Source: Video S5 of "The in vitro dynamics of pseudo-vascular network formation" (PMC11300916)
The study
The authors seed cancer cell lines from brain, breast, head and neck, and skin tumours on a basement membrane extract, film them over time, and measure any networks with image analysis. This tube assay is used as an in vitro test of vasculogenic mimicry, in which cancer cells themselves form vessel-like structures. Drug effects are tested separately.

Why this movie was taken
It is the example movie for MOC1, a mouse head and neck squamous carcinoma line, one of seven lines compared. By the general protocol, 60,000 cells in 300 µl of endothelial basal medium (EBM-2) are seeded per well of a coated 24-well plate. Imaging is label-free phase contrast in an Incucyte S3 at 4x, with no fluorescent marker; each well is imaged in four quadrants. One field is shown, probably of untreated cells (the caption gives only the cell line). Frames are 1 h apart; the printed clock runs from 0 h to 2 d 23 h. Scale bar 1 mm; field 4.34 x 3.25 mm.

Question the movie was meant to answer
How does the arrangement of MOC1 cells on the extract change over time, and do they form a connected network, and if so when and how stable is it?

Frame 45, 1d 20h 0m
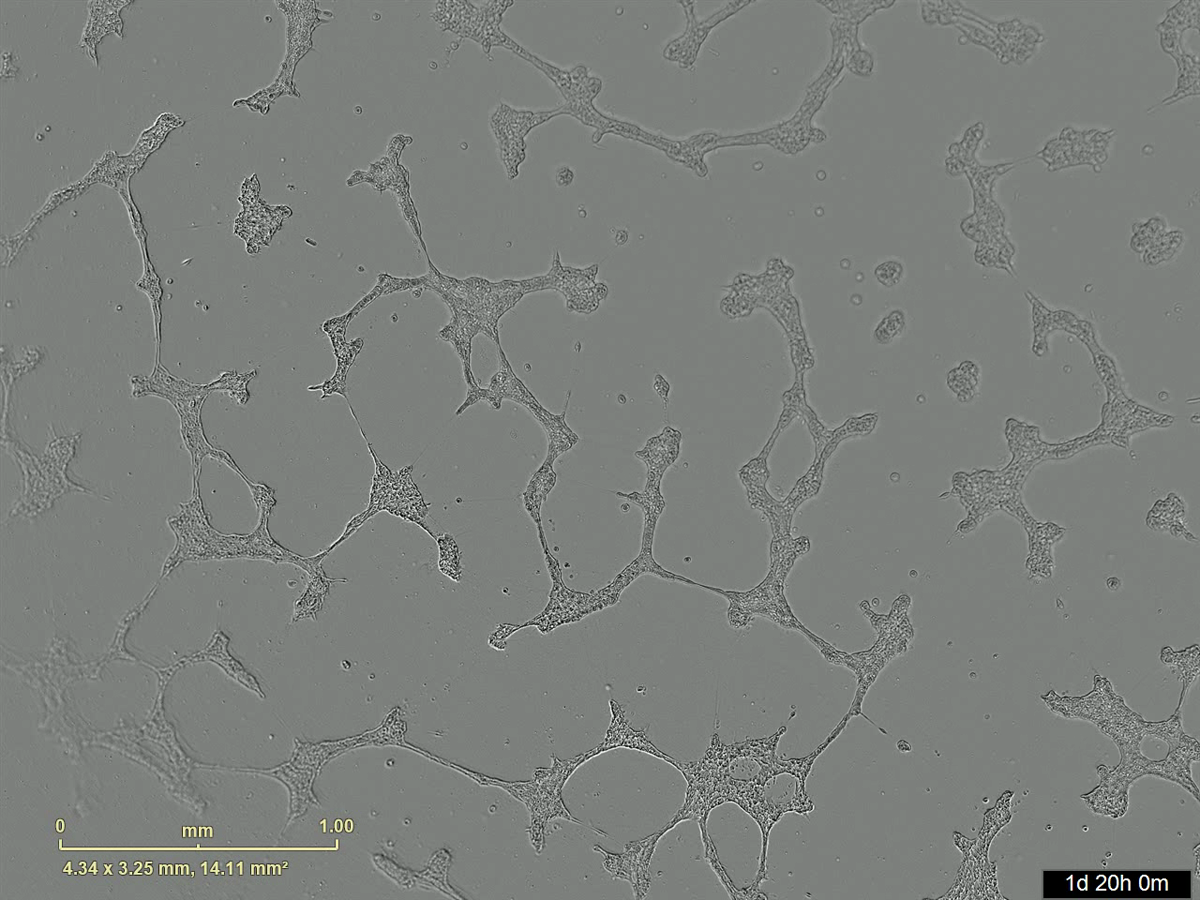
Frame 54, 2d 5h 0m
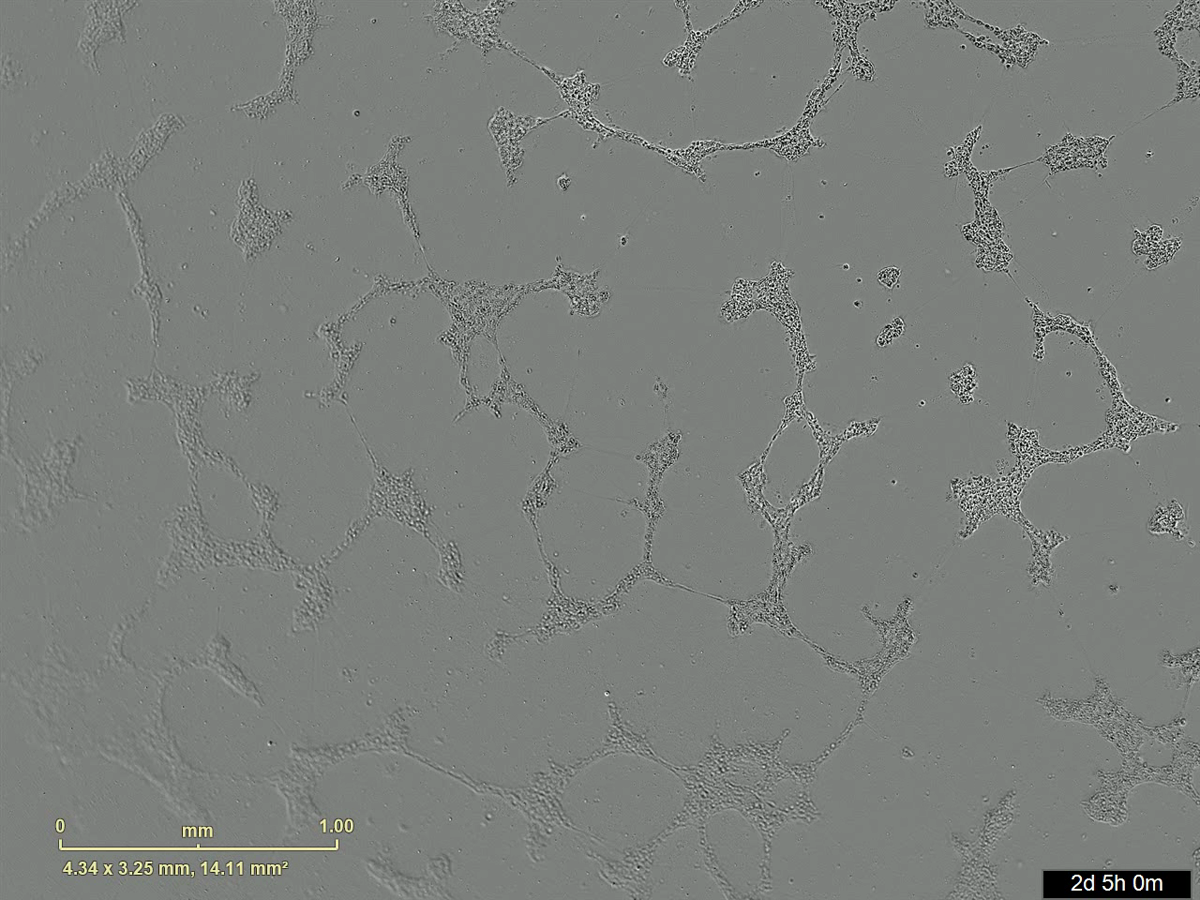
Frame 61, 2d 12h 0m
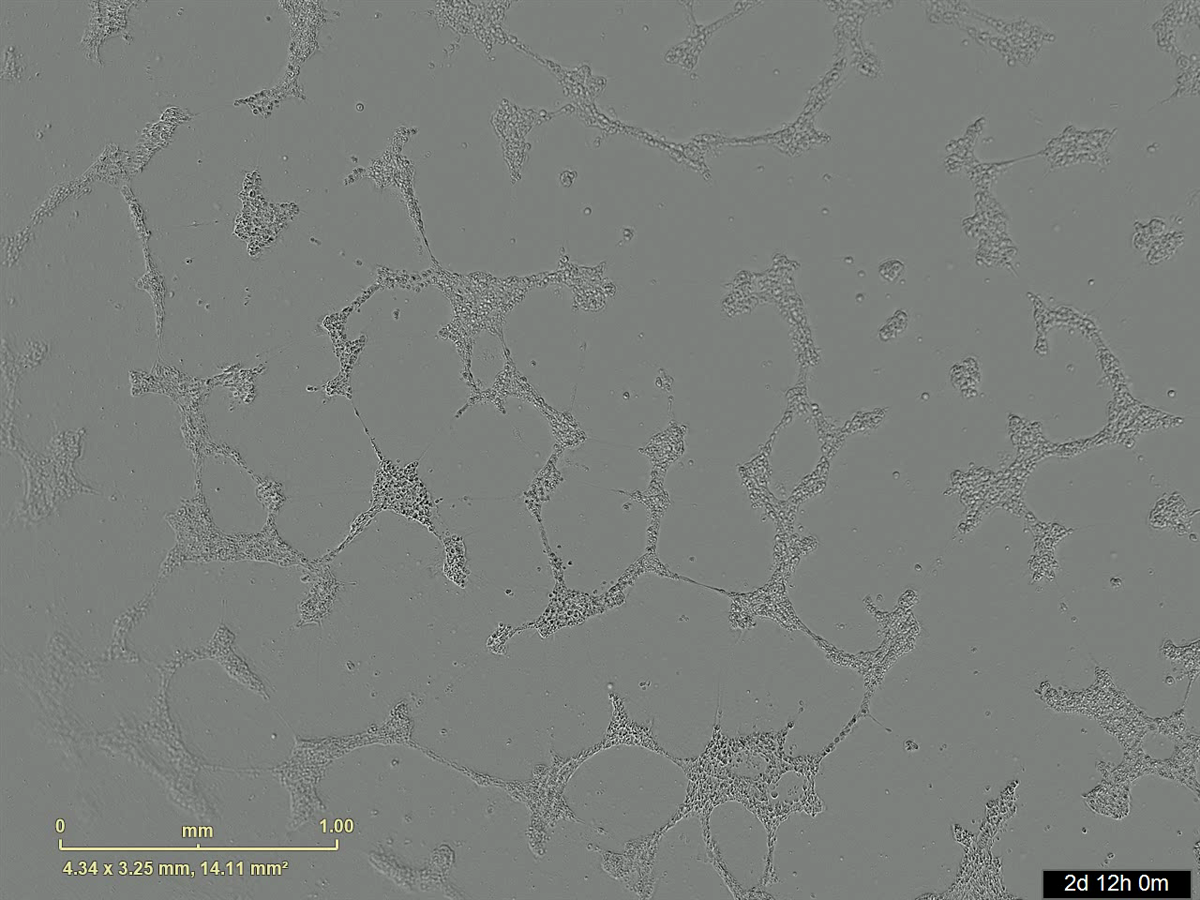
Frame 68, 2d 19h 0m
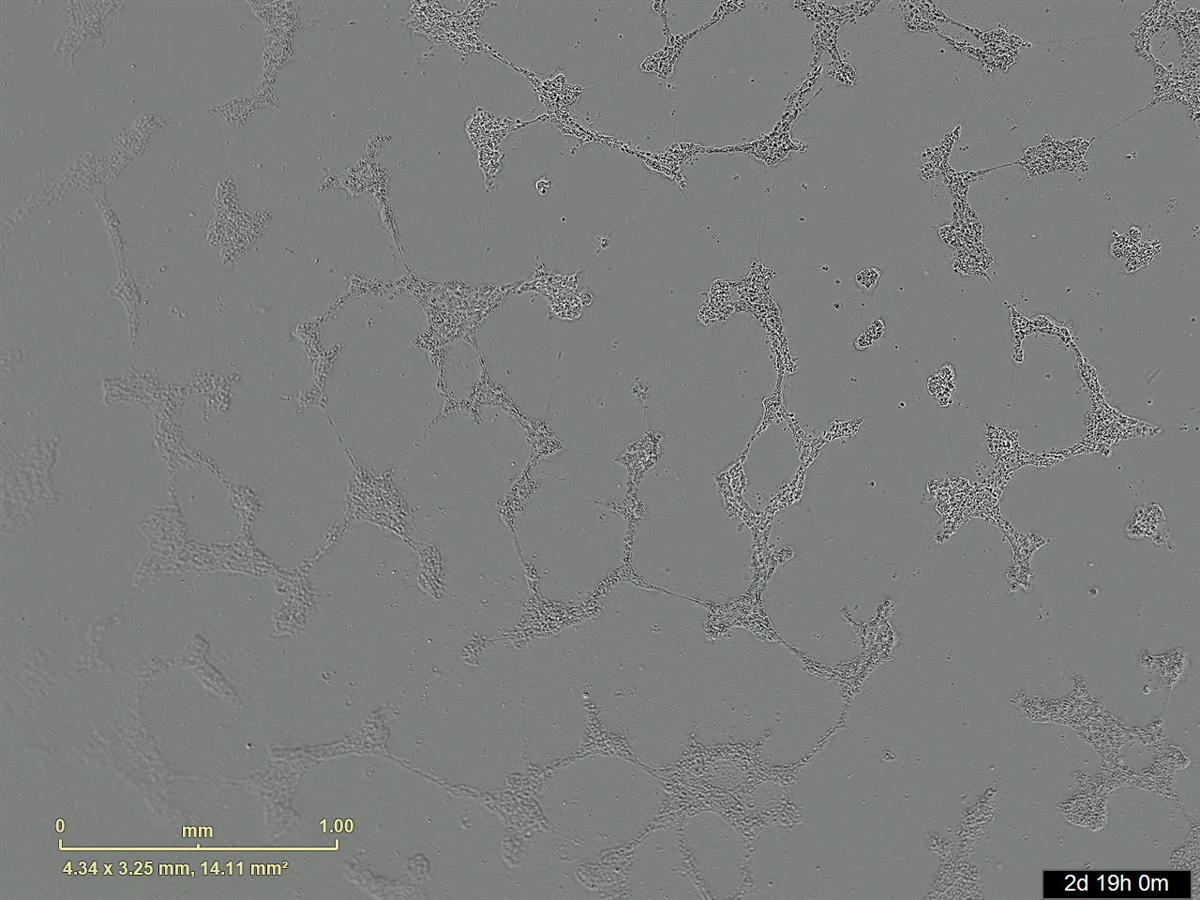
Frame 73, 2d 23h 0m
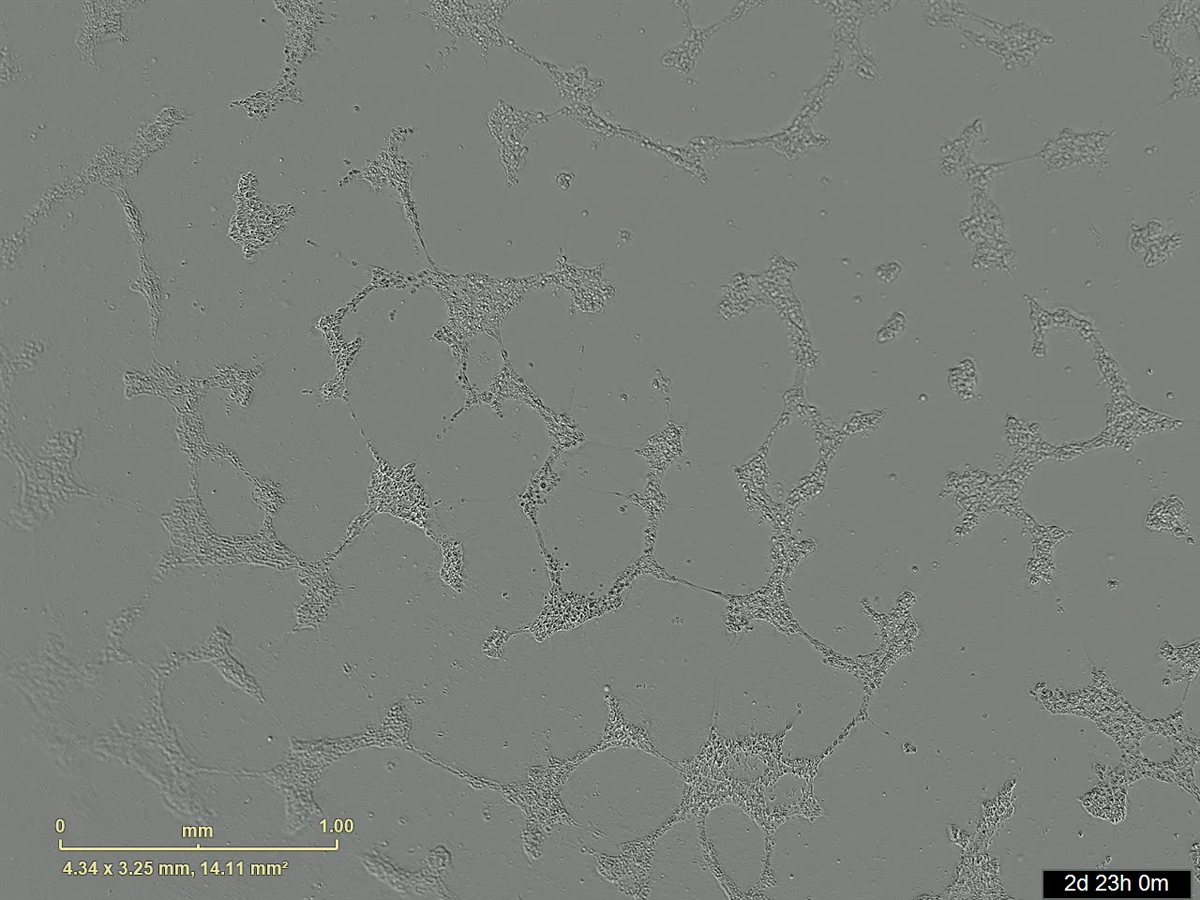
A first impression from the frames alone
Cells become granular while the network outline stays fixed. From about 1d 20h, smooth junctions become fields of rounded bodies with ragged edges, and the change is seen across the sharp parts of the field by the third day. Yet cords, rings and isolated clumps hold their places. Inference: the geometry no longer depends on active remodelling, so a late image scored as a stable network could record a passive remnant. Medium exhaustion or declining viability could cause a field-wide change, but neither was measured. Apparent spatial order is confounded by alternating focus.

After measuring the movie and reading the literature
Cancer-cell network turns granular but keeps its shape
In one filmed field, mouse tumour cells in a net-like pattern turned granular after nearly two days on a gel while the net almost kept its shape, so a late picture could show a dying remnant rather than a stable living network, although cell death was not tested.

First, what could not be tested: no viability dye, medium change, myosin inhibition or second MOC1 well exists in this material. Death and its cause are therefore inference.

MOC1 cells form a fine mesh on the gel that coarsens into cords and nodes over a day and a half. The first reader noticed that these later become granular while the layout stays put. In this one field both halves hold, with limits.

The movie alternates between two focus states, so I compared like with like. In left-sharp frames the left-central junction and clump are smooth at 24-39 and granular from 45. In right-sharp frames the cords are smooth at 38-43 and granular at 54-69. The change is present in 2 of 2 focus states, while cell-free background texture stays flat. The texture ratio supports this only weakly: its rise is largely lost coarse contrast, and in 4T1-T it missed granular clumps that are visible. Onset lies between 39 and 45; frame 42 is still smooth.

Boundaries moved about 20 um in 6 h at 22-31, 7.6 um at 36-42, and 4-5 um in 5-8 h once granular, close to the measurement floor of about 2.5 um. Over 26-27 h the outline still shifted by about 12 um on average, and left-sharp movement rose slightly during granulation, so 'nearly fixed' is the fair wording. Matched 2-h interior correlation was 0.28-0.55 at 28-30, 0.71-0.82 at 36-38, dipped to 0.53-0.80 at 45-47, and reached 0.88-0.96 in 6 of 6 patches at 64-66. Thin strands bead and fragment.

Most slowing therefore preceded granulation, and granulation did not stop the network. Declining viability in unrefreshed basal medium is the most likely account, about 70%; the authors' EBM-2 curve for MOC1, without gel, is weak and then slightly falling. Quiescent living cells under balanced tension remain possible, about 20%.

The full pattern appears in 0 of 3 other movies long enough to test. By eye, 4T1-T contracts and then turns granular, B16-F10 keeps contracting, and MOC2 stays cobblestoned.

The paper scored MOC1 at 8-12 h and notes late aggregation; its scores are not affected. Supplementary Figs S2-S6 were not opened as images. Short-lived gel networks with reduced viability are known for endothelial cells. What is left as new is modest: one MOC1 field whose late outline could be scored as a network when it is probably a remnant.

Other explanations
1) Living but quiescent cells rounding up under balanced tension, about 20%. For: slowing and interior stillness precede granulation; outline hardly retracts. Against: ragged edges and fragmenting strands. Untested: no myosin inhibition.
2) Loss of cell-cell junctions or differentiation without death, about 5%. Phase contrast cannot exclude it.
3) Focus change only, about 3%. For: focus alternates constantly, and part of the ratio change is loss of coarse contrast. Against: visible in 2 of 2 focus states with flat background texture.
4) Proliferation into more, smaller cells, about 2%. Against: area ratio 0.94-1.06 after 43-46 and little interior movement.

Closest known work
Nearest opened: PMC9600603 (passages): HUVEC tubes on Matrigel become unstable and disintegrate after 24 h, citing Ranta et al. 1998, 'Reduced Viability of Human Vascular Endothelial Cells Cultured on Matrigel' (title only, not opened). Same: short-lived gel networks, reduced viability. Differs: endothelial, and the network falls apart. Left as new: in one MOC1 field, the outline nearly persists after the cells turn granular.
PMC4263020 (passages): thin-layer assay with less network breakdown and less meniscus defocus; endothelial, no granular remnant in the passages read.
PMC6688045 (abstract opening only): calls the in vitro mimicry model controversial; not opened.
PMC11300916 (source, opened in part): transient networks, late aggregation.

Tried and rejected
Onset at frame 42: rejected, still smooth. Left-to-right spread: not testable. Fine/coarse ratio as a stand-alone marker: rejected; early loose cells score as high, and in 4T1-T it stayed at 4.0-4.1 late although granular clumps are visible, so it missed a case I can see. Cross-movie persistence: MOC1 rises to 0.91, B16-F10 mostly near 0.55, MOC2 and 4T1-T 0.2-0.3. Focus and jitter were not matched there and even static-looking 4T1-T clumps score low, so I do not use it as evidence of difference between lines; that contrast rests on viewing. Whole-frame correlation: dominated by focus and jitter, replaced by local matching.

